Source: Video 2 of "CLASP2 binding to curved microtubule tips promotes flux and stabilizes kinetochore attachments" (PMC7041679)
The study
The authors deplete CLASP1 and CLASP2 from human U2OS cells by RNAi, express RNAi-resistant normal or mutant versions of CLASP2, and test what its different domains do in mitosis.

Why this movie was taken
It shows the wild-type version, for comparison with undepleted and depleted parental cells and with the mutants. The cell was treated with CLASP1 and CLASP2 siRNA and expresses wild-type mRFP-CLASP2γ, an isoform lacking the TOG1 domain. Left panel, merge: mRFP-CLASP2γ red, H2B-GFP (chromatin) green, microtubules magenta (20 nM SiR-tubulin). Right panel: H2B-GFP alone in white. The line also carries photoactivatable GFP–α-tubulin; no photoactivation is described for this film. Spinning-disk confocal, 60× objective, 37°C; 11 planes 1 µm apart, every 2 min. The clock is in hours:minutes, 00:00 to 01:14. No scale bar is visible in the supplied frames.

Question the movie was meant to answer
In a cell whose only intended source of CLASP is this wild-type construct, how do the chromosomes and microtubules behave through mitosis, how long do the stages take, and are the chromosomes segregated accurately?

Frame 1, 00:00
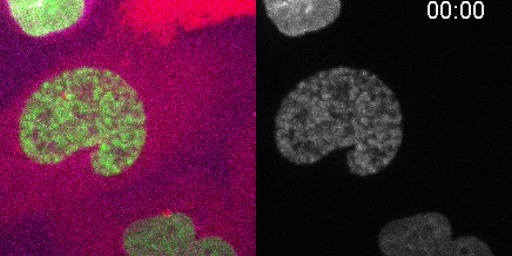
This human U2OS cell is preparing to divide, and its accuracy will depend on how spindle microtubules attach to kinetochores, the protein assemblies on each centromere. Microtubules at a kinetochore must keep gaining and losing tubulin while staying attached, so that chromosomes can align and wrong attachments can be released. From other work, CLASPs bind near growing plus ends, at kinetochores and at centrosomes (PMC4265759), where they favour rescue and limit catastrophe; losing them gives short or collapsed spindles and segregation errors. Here RNAi targets endogenous CLASP1 and CLASP2, and the film tests whether wild-type CLASP2γ, which lacks TOG1, can support mitosis.

The cell appears to be in prophase. Its H2B-GFP chromatin is gathered into coarse clumps and short threads, unlike the smoother chromatin of its neighbours, so condensation has begun. The nuclear envelope is probably still intact: the chromatin keeps a sharp, deeply indented outline, and mRFP-CLASP2γ over the nucleus stays at roughly two-thirds of its cytoplasmic level. A small CLASP2γ spot over the nucleus carries no extra SiR-tubulin, so it could be a centrosome that is not yet nucleating strongly or simply a cytoplasmic cluster. SiR-tubulin shows no spindle yet. A far brighter neighbour shows that mRFP-CLASP2γ levels vary between cells, so rescue here reflects this cell's own dose.

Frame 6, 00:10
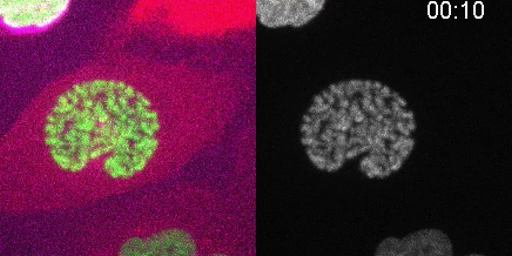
The cell moves through late prophase over these ten minutes, compacting its genome steadily into separable chromosomes. The H2B-GFP clumps resolve into thick, short threads with clear gaps between them. In other cells, condensin, driven by rising CDK1 activity, folds chromatin in this way so that the arms can later be moved without tangling. Many threads still line a smooth, notched boundary, and mRFP-CLASP2γ remains lower over both sides of the nucleus than in the cytoplasm, so the nuclear envelope is probably still holding.

The nucleus shrinks by roughly a tenth in width and height and becomes rounder, while the notch deepens: CLASP2γ-containing cytoplasm, at first confined to the lowest third of the nucleus, reaches about its middle as a fold by 00:10. A weak SiR-tubulin focus at the fold's tip is probably a centrosome lying against the envelope; in other cells, such envelope folds form where dynein on centrosomal microtubules pulls on it. Around the nucleus, the cytoplasm gains a sharper, narrower outline, which fits early mitotic rounding as adhesions are released and the cell draws in. No spindle is visible, so CLASP2γ's support of kinetochore attachment is not yet being tested.

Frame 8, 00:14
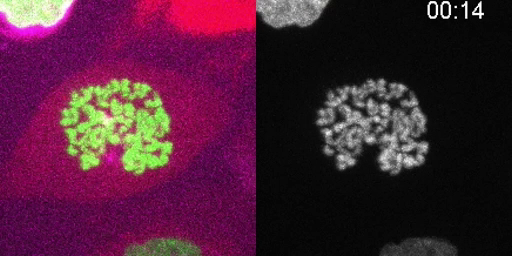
The cell breaks down its nuclear envelope between 00:12 and 00:14, moving from prophase into prometaphase. At 00:12 the chromosomes still line a smooth, curved boundary and mRFP-CLASP2γ is still held out of much of the nucleus; by 00:14 it fills the nuclear space, gaps between chromosomes included, at the cytoplasmic level. The cytoplasmic protein itself therefore reports that the permeability barrier has gone. In the same interval the chromosome arms jut out unevenly, the chromatin mass narrows, and individual chromosomes are shorter and more distinct. In other cells, CDK1 and PLK1 disassemble the lamina and nuclear pores, while microtubule motors help tear the envelope. This gives a starting point for timing mitosis.

Two SiR-tubulin foci now stand out, one among the chromosomes and one in the notch. They are probably the centrosomes, nucleating more microtubules as they mature; the inner one lies close to where the weaker focus sat at the fold's tip. Neither shows a resolvable excess of mRFP-CLASP2γ. The foci are only about a third of the chromatin width apart, so a bipolar spindle has yet to form. The cell body continues to draw in. Kinetochore capture can now begin, although no attachments are resolved.

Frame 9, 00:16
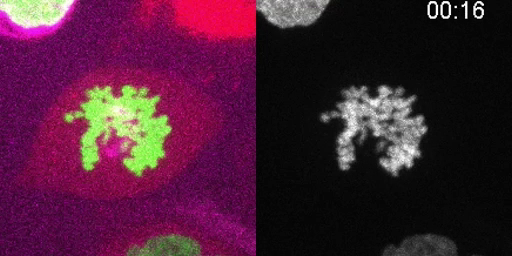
The cell is now clearly in prometaphase, with its chromosomes freed and drawn inward within two minutes. The gaps between them close, the mass (apart from one outlying chromosome) loses nearly a fifth of its width, and arms project outward around its edge. This collapse follows the loss of the CLASP2γ barrier by one frame, as expected once the envelope no longer holds the chromosomes at its rim.

Actomyosin may do much of this: in U2OS cells, a contractile network left on envelope remnants shrinks the space the chromosomes occupy, mostly within 8 minutes of breakdown and largely without microtubules (PMC6634967). Kinetochore dynein drawing chromosomes poleward and chromokinesins pushing arms outward probably contribute too; these frames cannot separate them.

Both SiR-tubulin foci strengthen, and microtubules now also fill the space between them, so a small spindle is forming. It carries no resolvable mRFP-CLASP2γ excess. Chromosomes curve around the notch focus, but the foci are only about a tenth farther apart, so the poles are still close together. The outlier may simply not have been captured yet; at this stage it is not an error.

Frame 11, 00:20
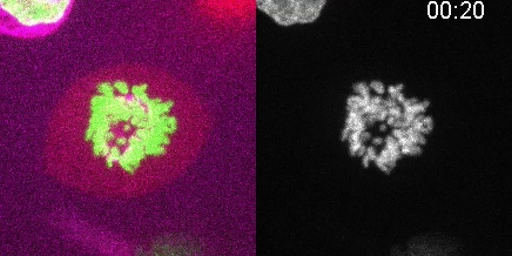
The cell has arranged its chromosomes into a prometaphase ring around a small spindle that already has two opposite poles. By 00:18 chromatin has almost closed the notch, and by 00:20 arms radiate outward around a clearing containing a few small chromatin spots, perhaps chromosomes or arms at other depths. In other human cells, dynein draws kinetochores along the sides of microtubules into such a rosette, an intermediate that loads chromosomes onto the young spindle before end-on attachment (PMC5832872).

The outlying chromosome still protrudes at 00:18 but has joined the ring by 00:20, consistent with late capture, although its kinetochores are not visible. The two SiR-tubulin foci move apart by about 40% in these four minutes, probably through kinesin-5 sliding, and now lie on opposite sides of the ring's interior, joined by arcs of microtubules along its inner edge. The spindle is therefore bipolar in outline, but chromosomes still surround and extend beyond both poles, and bi-orientation is not resolved.

Meanwhile the cell loses its pointed ends and rounds up, making room for the spindle. mRFP-CLASP2γ remains largely diffuse, with no resolvable kinetochore pool; early chromosome gathering proceeds, but alignment has yet to be tested.

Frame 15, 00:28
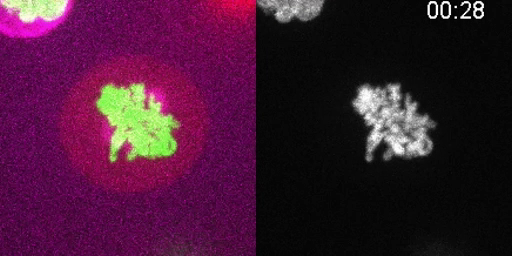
The cell turns its bipolar spindle and gathers chromosomes from around the poles toward the region between them, although not yet into a metaphase plate. The distance between the SiR-tubulin poles stays almost unchanged from 00:20, but the axis turns by about 30° in the image plane. The brighter pole moves from within the ring to its outer flank, where chromatin forms a cleft around it by 00:24; by 00:28 a weaker pole lies on the opposite flank. Poles and chromosomes are therefore exchanging places: the chromatin that surrounded the spindle is moving to its middle. Cortical dynein pulling on astral microtubules probably turns the axis, as in other cells. Some turning out of the image plane could also contribute, but the steady pole distance gives no sign that it is large.

Chromatin fills the clearing by 00:26, then forms a ragged diagonal band between the poles. Long arms still trail beside the weaker pole, so congression is incomplete 14–16 minutes after envelope breakdown. The cell is now nearly round. With wild-type CLASP2γ present, the spindle has not collapsed, but attachment accuracy remains untested.

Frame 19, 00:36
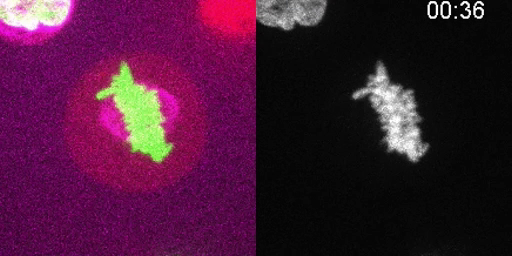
The cell has aligned nearly all its chromosomes into a metaphase plate, about 22–24 minutes after envelope breakdown. The arms trailing beside the weaker pole shorten by 00:30 and are largely drawn in by 00:32; the chromatin band then tightens to roughly two-thirds of its earlier thickness. In other cells, kinetochore motors, microtubule turnover and chromokinesin forces on the arms combine to centre chromosomes this way.

SiR-tubulin now fills two similar half-spindles, as the weaker side catches up and the spindle widens and lengthens by about a tenth. Kinetochore fibres are probably thickening as attachments stabilise. The spindle and plate also turn by about 20–25°, probably through cortical pulling on astral microtubules.

One arm reaches poleward from the plate's end from 00:32 to 00:36. Its base joins the plate, so its centromere may already be aligned. The sister chromatids have not separated: wild-type CLASP2γ accompanies efficient congression here, but segregation accuracy remains untested.

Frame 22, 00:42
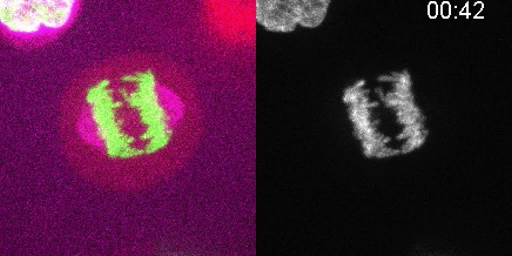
The cell enters anaphase between 00:40 and 00:42, about 26–30 minutes after envelope breakdown. In other cells, satisfying the spindle checkpoint lets APC/C trigger securin and cyclin B destruction, freeing separase to cut cohesin. The near-synchronous parting of the whole plate within two minutes fits that switch. The poleward arm is folded into the plate by 00:40, supporting my view that its centromere was already aligned.

The two H2B-GFP sets lead toward their poles while arms trail inward, as expected when kinetochores pull. The SiR-tubulin spindle also lengthens by roughly a third, but the chromatids separate further than this alone explains, so chromatid-to-pole movement and spindle elongation probably both contribute.

Chromatin still spans one edge of the gap, and shorter arms reach in elsewhere. These are probably long arms still disentangling or overlapping in projection, but a bridge remains possible. No isolated lagging chromosome is evident, and no furrow has formed.

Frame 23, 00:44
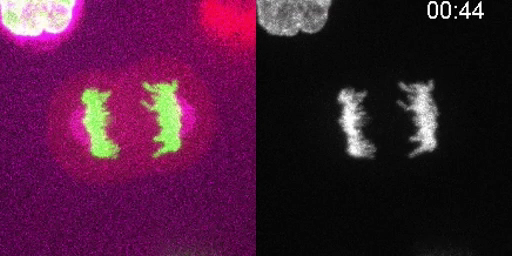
The cell completes the visible separation of its sister chromatids and moves into mid-to-late anaphase. The chromatin that spanned one edge of the gap has parted, leaving short arms trailing from both sets, so it was probably long arms disentangling, which topoisomerase II helps resolve, or overlapping in projection. No H2B-GFP bridge or isolated lagging chromosome remains, although H2B would not show ultrafine DNA bridges, and chromosome number cannot be counted.

The distance between the sets grows by about half in two minutes, while the SiR-tubulin poles move apart by roughly a fifth. Spindle elongation therefore probably supplies much of this movement. The shrinking tubulin caps behind the chromatin also fit kinetochore fibres shortening.

The cell stretches along the spindle axis and dents slightly on one side between the chromatid sets, probably the first sign of furrowing. In other cells, midzone and astral microtubules direct RhoA and actomyosin there. No CLASP2γ enrichment at the midzone is resolved yet.

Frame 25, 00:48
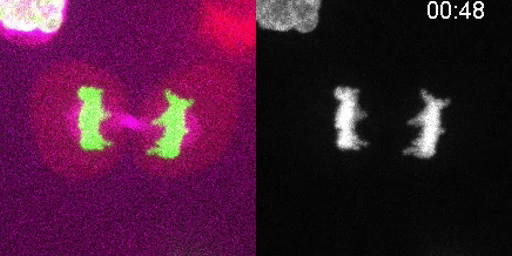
The cell is now in late anaphase to early telophase and has carried cytokinesis most of the way through ingression. The earlier dent was the start of the furrow: both flanks are deeply pinched by 00:46, and by 00:48 only a narrow waist remains, 6–8 minutes after anaphase onset. In other cells, centralspindlin and Ect2 activate RhoA at the equator to drive the actomyosin ring.

As the furrow closes, diffuse SiR-tubulin between the chromatid sets becomes a compact bundle, while the polar signal fades. Furrow squeezing and PRC1/kinesin-4 bundling of antiparallel microtubules probably both contribute. CLASPs join this midzone in other work, but no mRFP-CLASP2γ enrichment is resolved here.

Chromatid separation grows by about a fifth by 00:46, then nearly stops, although the daughters' cell bodies keep moving apart. Each H2B-GFP set compacts, with arms still trailing. No chromatin crosses the cleft, supporting clean segregation; abscission has not visibly occurred.

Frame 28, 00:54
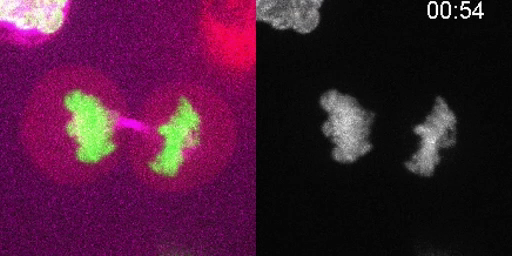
The daughter cells move through telophase and begin rebuilding interphase-like nuclei, 12–14 minutes after anaphase onset. H2B-GFP dims steadily in both sets while each spreads and its outline softens; the neighbouring nucleus barely dims, so chromatin decompaction is more likely than bleaching. In other cells, falling CDK1 activity and phosphatases reverse condensation as membranes enclose the chromatin; the envelope is unlabelled here. One set nearly doubles in width, mostly between 00:52 and 00:54. Its sister spreads less, so tilting toward a face-on view probably adds to the change.

The less-spread set grows lobes on its poleward side around a cleft with weak SiR-tubulin, probably chromatin wrapping around the centrosome region. Polar tubulin otherwise fades as the spindle disassembles.

The daughters round up, and the midzone narrows into a thin, bright bundle, probably becoming the midbody bridge. Chromatid separation stays nearly constant. No separate chromatin fragment or bridge appears, still supporting accurate segregation with wild-type CLASP2γ.

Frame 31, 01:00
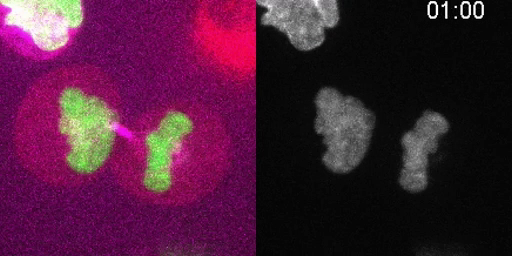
The daughters continue through telophase, probably enclosing and reopening their chromatin into nuclei. H2B-GFP dims further in both while the neighbouring nucleus stays bright, again favouring decompaction over bleaching. Over these six minutes, ragged arms merge into smooth, rounded lobes. In other cells, BAF cross-links chromosome surfaces so that one envelope wraps the whole set, and restored nuclear import then drives swelling. One nucleus is visibly larger by 01:00; its sister smooths but stays narrow, probably seen more edge-on, so their different sizes do not show unequal segregation.

The thin chromatin lobe beside the narrow nucleus's cleft fades or is drawn in, while weak SiR-tubulin remains in the hollow, still consistent with a centrosome there. A similar weak patch lies on the poleward side of the larger nucleus.

The midzone bundle shortens only slightly, by about an eighth, as its fainter flanks thin, and it swings with the daughters' changing axis. It is probably compacting into the midbody, although tilt could contribute. It persists, so abscission is not evident. No micronucleus or chromatin bridge is visible.

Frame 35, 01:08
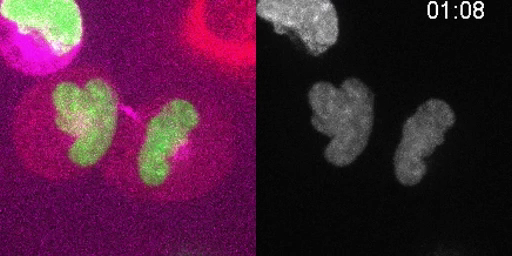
The daughters are moving from late telophase toward early G1, 26–28 minutes after anaphase onset. Each continues to loosen its chromatin: H2B-GFP dims a little further, and the narrow nucleus gains about a third in area, mostly after 01:04, while its sister gains only about a sixth. Their sizes therefore begin to converge, weakening any suggestion of unequal segregation. Regained nuclear import is probably driving swelling, although a change in tilt could contribute.

Both nuclei are now curved, with their hollows facing away from the sister cell. Each hollow holds a SiR-tubulin patch of similar strength, steady or slightly stronger than at 01:00. Each centrosome is probably starting to organise an interphase microtubule array, its position having shaped the nucleus as the chromosomes gathered around the old pole.

The midzone bundle shortens by about a quarter and fluctuates in brightness but persists as a thin, probable midbody. Compaction or tilt could explain the shortening; abscission is still not evident. No micronucleus or chromatin bridge appears.

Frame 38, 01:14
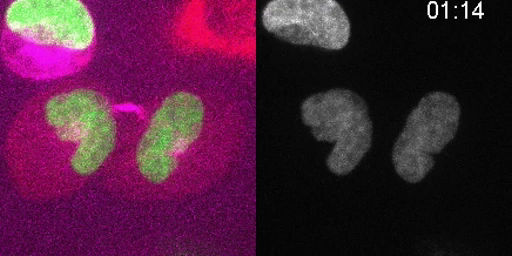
The daughters are entering early G1 as a matched pair, 32–34 minutes after anaphase onset. The narrower nucleus broadens again by roughly a quarter, mainly by 01:12, and now nearly matches its sister, whose upper lobes merge into one smooth contour. Continued import-driven swelling probably contributes, though tilt may too. Both nuclei keep a hollow facing away from the sister, with weak SiR-tubulin at a probable centrosome. The cell bodies spread outward, probably re-adhering after mitotic rounding.

The midbody bundle lengthens by about a quarter and bends, so its earlier shortening may have been partly tilt rather than compaction. It still links the daughters; abscission is not seen.

In this cell, wild-type CLASP2γ accompanies a stable bipolar spindle, a plate by 00:36, anaphase 26–30 minutes after envelope breakdown, and two nuclei without a visible bridge, laggard or micronucleus. That fits functional rescue without TOG1, but one cell cannot establish it: residual CLASP is unmeasured, chromosomes are uncounted, and the control and mutant cells are needed.

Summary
A dividing cell hands each daughter one copy of every chromosome by attaching sister kinetochores to opposite spindle poles. In other work, CLASPs help by keeping attached microtubules growing and turning over. Here, the U2OS cell condensed its chromatin from 00:00 and lost its nuclear barrier between 00:12 and 00:14, when mRFP-CLASP2γ filled the nuclear space. Two SiR-tubulin foci, probably centrosomes, then lay close together; they moved to opposite sides of a small spindle by 00:20, with the chromosomes in a ring around it. The axis then turned while chromosomes left the poles for the middle, and nearly all were on a plate by 00:36. Sister chromatids separated between 00:40 and 00:42, probably through both poleward movement and spindle elongation. Chromatin still spanning one edge of the gap at 00:42 had parted by 00:44. The furrow left only a narrow waist by 00:48, and the midzone microtubules became a thin bundle by 00:54. The daughters then decondensed their chromatin, rebuilt rounded nuclei and spread. At 01:14 they still shared a probable midbody, with no visible abscission.

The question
The movie answers this partly. The spindle was bipolar in outline by 00:20 and did not collapse; chromosomes aligned about 22–24 minutes after envelope breakdown, anaphase followed at 26–30 minutes, and the furrow was nearly closed 6–8 minutes later. In the paper's Video 1, anaphase came about 14–18 minutes after apparent breakdown in the undepleted cell, and about 60–64 minutes in the CLASP1/2-depleted cell, which then had lagging chromosomes. This cell is thus nearer the undepleted one, though not as fast. Segregation looked accurate: the strands at 00:42 cleared by 00:44, the two sets carried nearly equal H2B-GFP at 00:46–00:48, and no persistent bridge, isolated laggard or micronucleus appeared through 01:14. Small gains or losses remain possible, because chromosomes were not counted and kinetochores were unlabelled. This outcome fits rescue by CLASP2γ without TOG1, but single cells, sampled every two minutes, cannot show it; that needs many cells and measured depletion.

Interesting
1. The spindle probably formed from poorly separated centrosomes. At 00:14, just after breakdown, the foci were a little over half their metaphase distance apart; by 00:20 they had reached about nine-tenths. In other work, insufficient separation before breakdown can raise attachment errors (PMC7262599), yet none is visible here. Moderately sure, since projection shortens distances. Test: track centrosomes in three dimensions across CLASP2γ levels.

2. Daughter nuclei may inherit their hollows from the spindle poles. At 00:54 chromatin wraps around weak SiR-tubulin, and at 01:14 both hollows face away from the sister and hold a patch of it. The mother nucleus also had a fold that deepened in prophase, with microtubule foci at its tip and mouth. Fairly sure of the association, less of its cause. Test: label centrosomes and envelope, then ablate a centrosome or depolymerise microtubules in telophase.

3. CLASP2γ showed no resolvable kinetochore, spindle or midzone enrichment while division proceeded. A small bound pool might suffice, but diffuse protein and the overlapping SiR-tubulin and chromatin signals in the merge could hide it. Low confidence. Test: view the mRFP channel alone with a kinetochore marker, and measure turnover by FRAP.

